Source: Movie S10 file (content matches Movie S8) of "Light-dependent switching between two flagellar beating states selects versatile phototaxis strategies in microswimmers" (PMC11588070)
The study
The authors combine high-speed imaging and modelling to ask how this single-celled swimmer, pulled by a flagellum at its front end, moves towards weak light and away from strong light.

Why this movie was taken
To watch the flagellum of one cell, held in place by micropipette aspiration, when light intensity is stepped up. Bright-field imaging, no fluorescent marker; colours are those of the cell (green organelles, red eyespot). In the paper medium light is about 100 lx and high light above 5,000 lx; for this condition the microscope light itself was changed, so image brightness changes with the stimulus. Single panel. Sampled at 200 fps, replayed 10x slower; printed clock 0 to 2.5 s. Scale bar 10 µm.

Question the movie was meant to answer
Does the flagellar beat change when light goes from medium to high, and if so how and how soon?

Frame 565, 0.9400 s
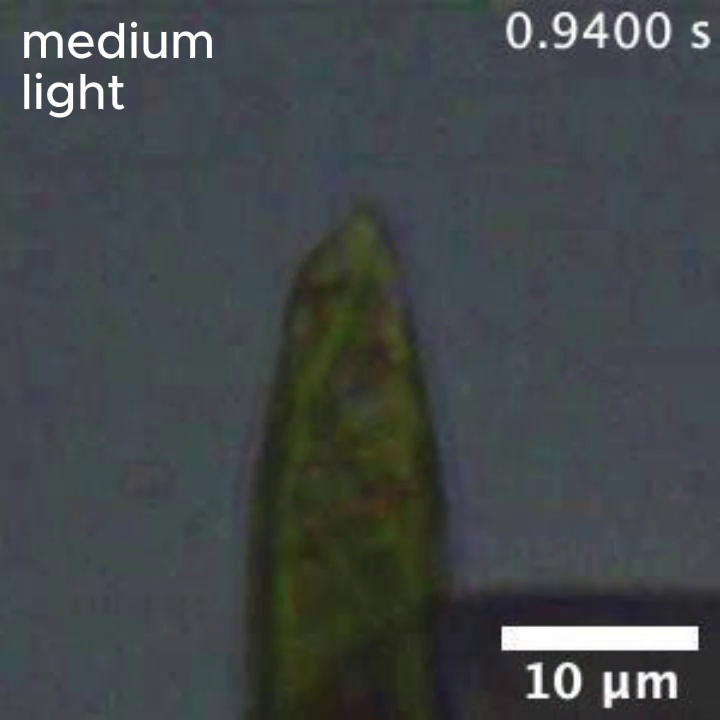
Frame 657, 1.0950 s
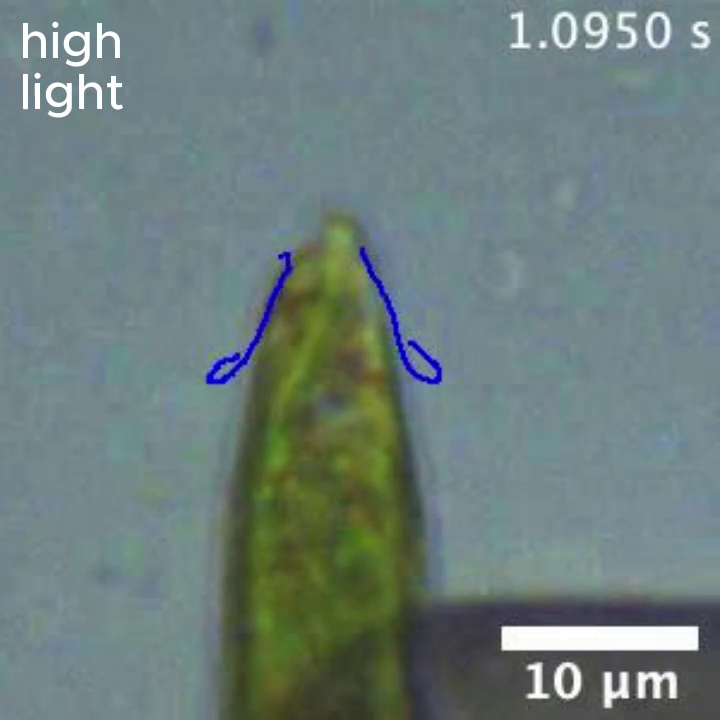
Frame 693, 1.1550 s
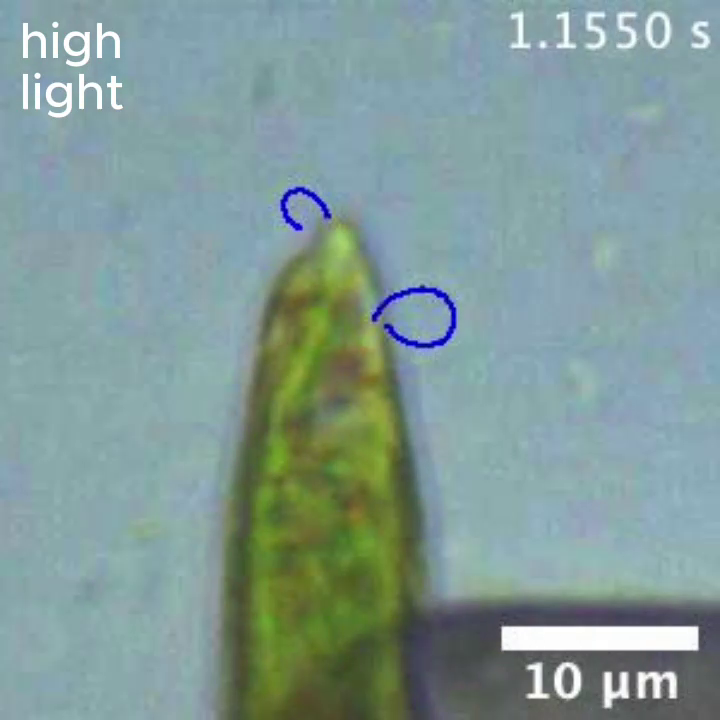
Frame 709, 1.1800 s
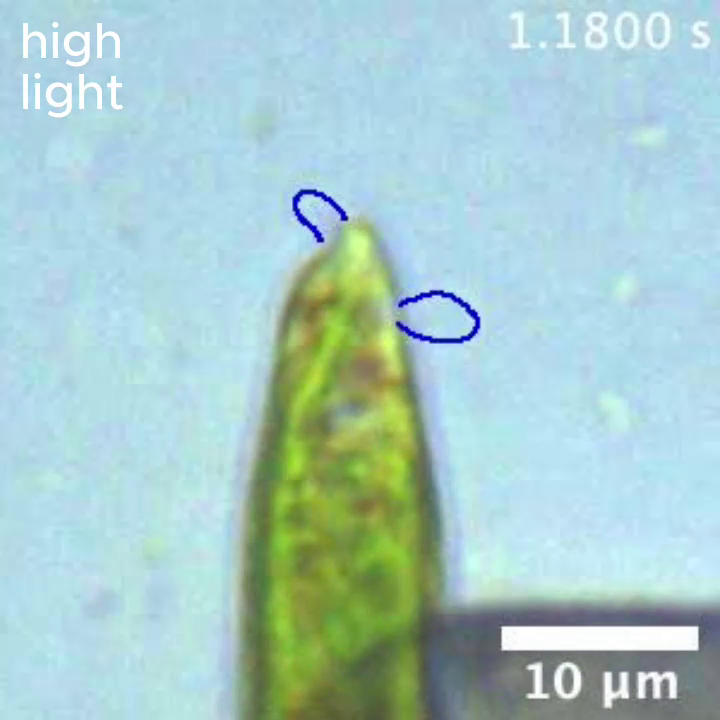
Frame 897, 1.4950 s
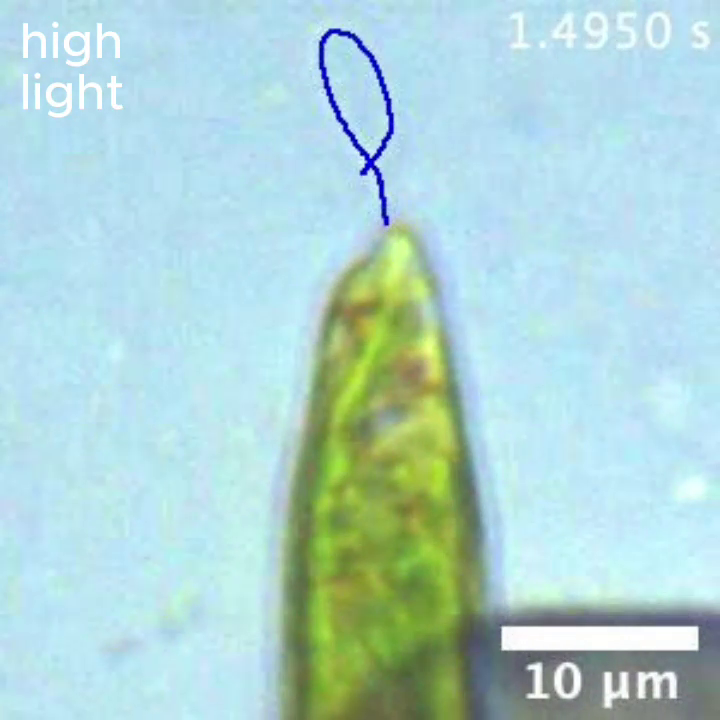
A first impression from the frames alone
Delayed, near all-or-none change of mode after many unchanged cycles. Seen: swept-back strokes repeat every 25-28 ms to about 1.275 s, roughly eleven cycles after the label and four after the steep rise ends. The mode then changes within one or two beats, and no swept-back stroke returns. Inference: a slow input with a sharp output suggests a threshold or bistable control of axonemal bending, perhaps set by accumulating cAMP. A fixed biochemical delay after the steep rise would give the same picture in one cell.

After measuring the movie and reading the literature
Beat direction flips late; forward reach grows gradually
In the one Euglena filmed as light was turned up, the swimming beat went on for about eleven strokes, its direction then flipped over two to three strokes, and its forward reach kept growing for about eight; the source paper already reports the delay and calls the switching continuous.

What cannot be tested comes first. This is one switch, in one cell, under one hand-turned, uncalibrated light ramp, seen through the authors' hand-drawn traces. No second movie shows medium to high light. Threshold and bistability need several step heights, ramp speeds and up/down series, and none exists here.

A Euglena was held on a pipette while the microscope lamp was turned up. Its swimming stroke sweeps back along the cell; its turning stroke stays ahead of it. The first reader saw a late, near all-or-none change between them.

The lateness is real. Grey level rose from 67 at 0.88 s to 86 at the label change, then steeply from 1.15 s to a plateau at about 1.19 s. Swept-back strokes continued to 1.275 s, about eleven after the label and three after the plateau, without a trend in mean height, although the extremes widened slightly. No swept-back stroke was seen afterwards to 2.5 s.

The sharpness is half right. Beat direction turned from about -40 to +50 degrees through two mixed beats, a width of about 65 ms (bootstrap 37-128 ms), which supports the first reader. Forward reach, however, grew over about eight beats, 3.5 to 10.2 µm, with a width of about 253 ms at flat display brightness. A pure step fits direction, height and reach worse than a graded rise, but is hardly worse for the back extreme. The reverse experiment, sm11, is also gradual, with noisy tip tracking.

The best explanation is a signalling lag, then a quick but continuous change. A threshold for starting it remains possible; bistability gains no support, since a fixed delay would look the same. Cyclic AMP is a plausible messenger, because bulk levels rise within 100 ms of light, but it was not measured here.

The source paper already holds the main point: a delay of 0.23 ± 0.06 s in 15 samples, a trace with a fast rise to an intermediate angle and a slow drift, and a statement that switching was continuous with a few transient beats, which were neglected. It also shows later returns to the swimming beat in high light, so 'no return' holds only for this short movie. A switching threshold was already proposed for free-swimming cells.

What is left is small: in one cell, direction changes faster than reach, and beat interval lengthens from about 27 ms (n = 8) to 33 ms (n = 7). The laboratory's 2018 paper was not available to check. More cells, automatic tracing and true light steps with separate imaging light would decide whether this is real.

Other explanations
1. Threshold for starting the change (about 0.4, overlaps the best explanation). For: old beat kept while grey level rose 68 to 222; direction flips in 2-3 beats. Against: a fixed delay after the steep rise gives the same picture; 1 uncalibrated ramp. Not separable here.

2. Bistable axonemal control with hysteresis (about 0.12). For: fast direction flip; two main beat patterns; stochastic returns later in Fig. S11. Against: two mixed beats, growing reach, intermediate angle for seconds in Fig. 6C(i), gradual reverse change in sm11. Sm11 keeps forward loops at grey level about 75 for 0.15-0.2 s, which resembles hysteresis but is equally lag, in another cell with another display scale.

3. Chance spontaneous switch (below 0.05). Against: Fig. 6B shows a switching proportion of about 0.9 for this step (read from the figure).

4. Artefact of tracing, brightness or movement: below 0.05 for the switch; about 0.25 for the slow growth of reach, since the traces are manual. Against: heights are measured from the tip in each frame, and raw late frames show forward loops.

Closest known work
Nearest: PMC11588070 (source, opened): same condition, delay and two beat patterns; switching called continuous. Left as new: only the beat-by-beat timing of direction, reach and period, in 1 cell.

PMC5325543 (opened, passages): free-swimming Euglena in blue light; hypothesises a threshold for switching flagellar motion and 'incomplete switching'; no response in photoactivated-cyclase knockdown. Differs: no flagellar waveform in the passages read.

PMC13024336 (opened, passages): bulk cAMP rises within 100 ms of light; knockdown of PACα removes the step-up response. Differs: no flagellar imaging in the passages read.

PMC8075587 (search abstract only): mechanics of the normal beat.

The source's reference 11 (Nature Physics 2018, same laboratory) was not found by search and not opened; it could already contain beat-level detail.

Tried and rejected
Recovering the unmarked flagellum before 0.9 s: not visible, while the same method works at 2.3-2.5 s, so the 0-0.9 s beat is unjudged. Saturation as the source of the delay: 2-3% near clipping at 1.20 s. Hysteresis from grey levels in sm11: not valid (another cell, uncalibrated display, noisy tip tracking). Beat timing in sm08/sm09: 10 ms sampling and missing traces. My first wording, that the sharp-change claim simply fails, was too strong: by beat angle the flip takes 2-3 beats.

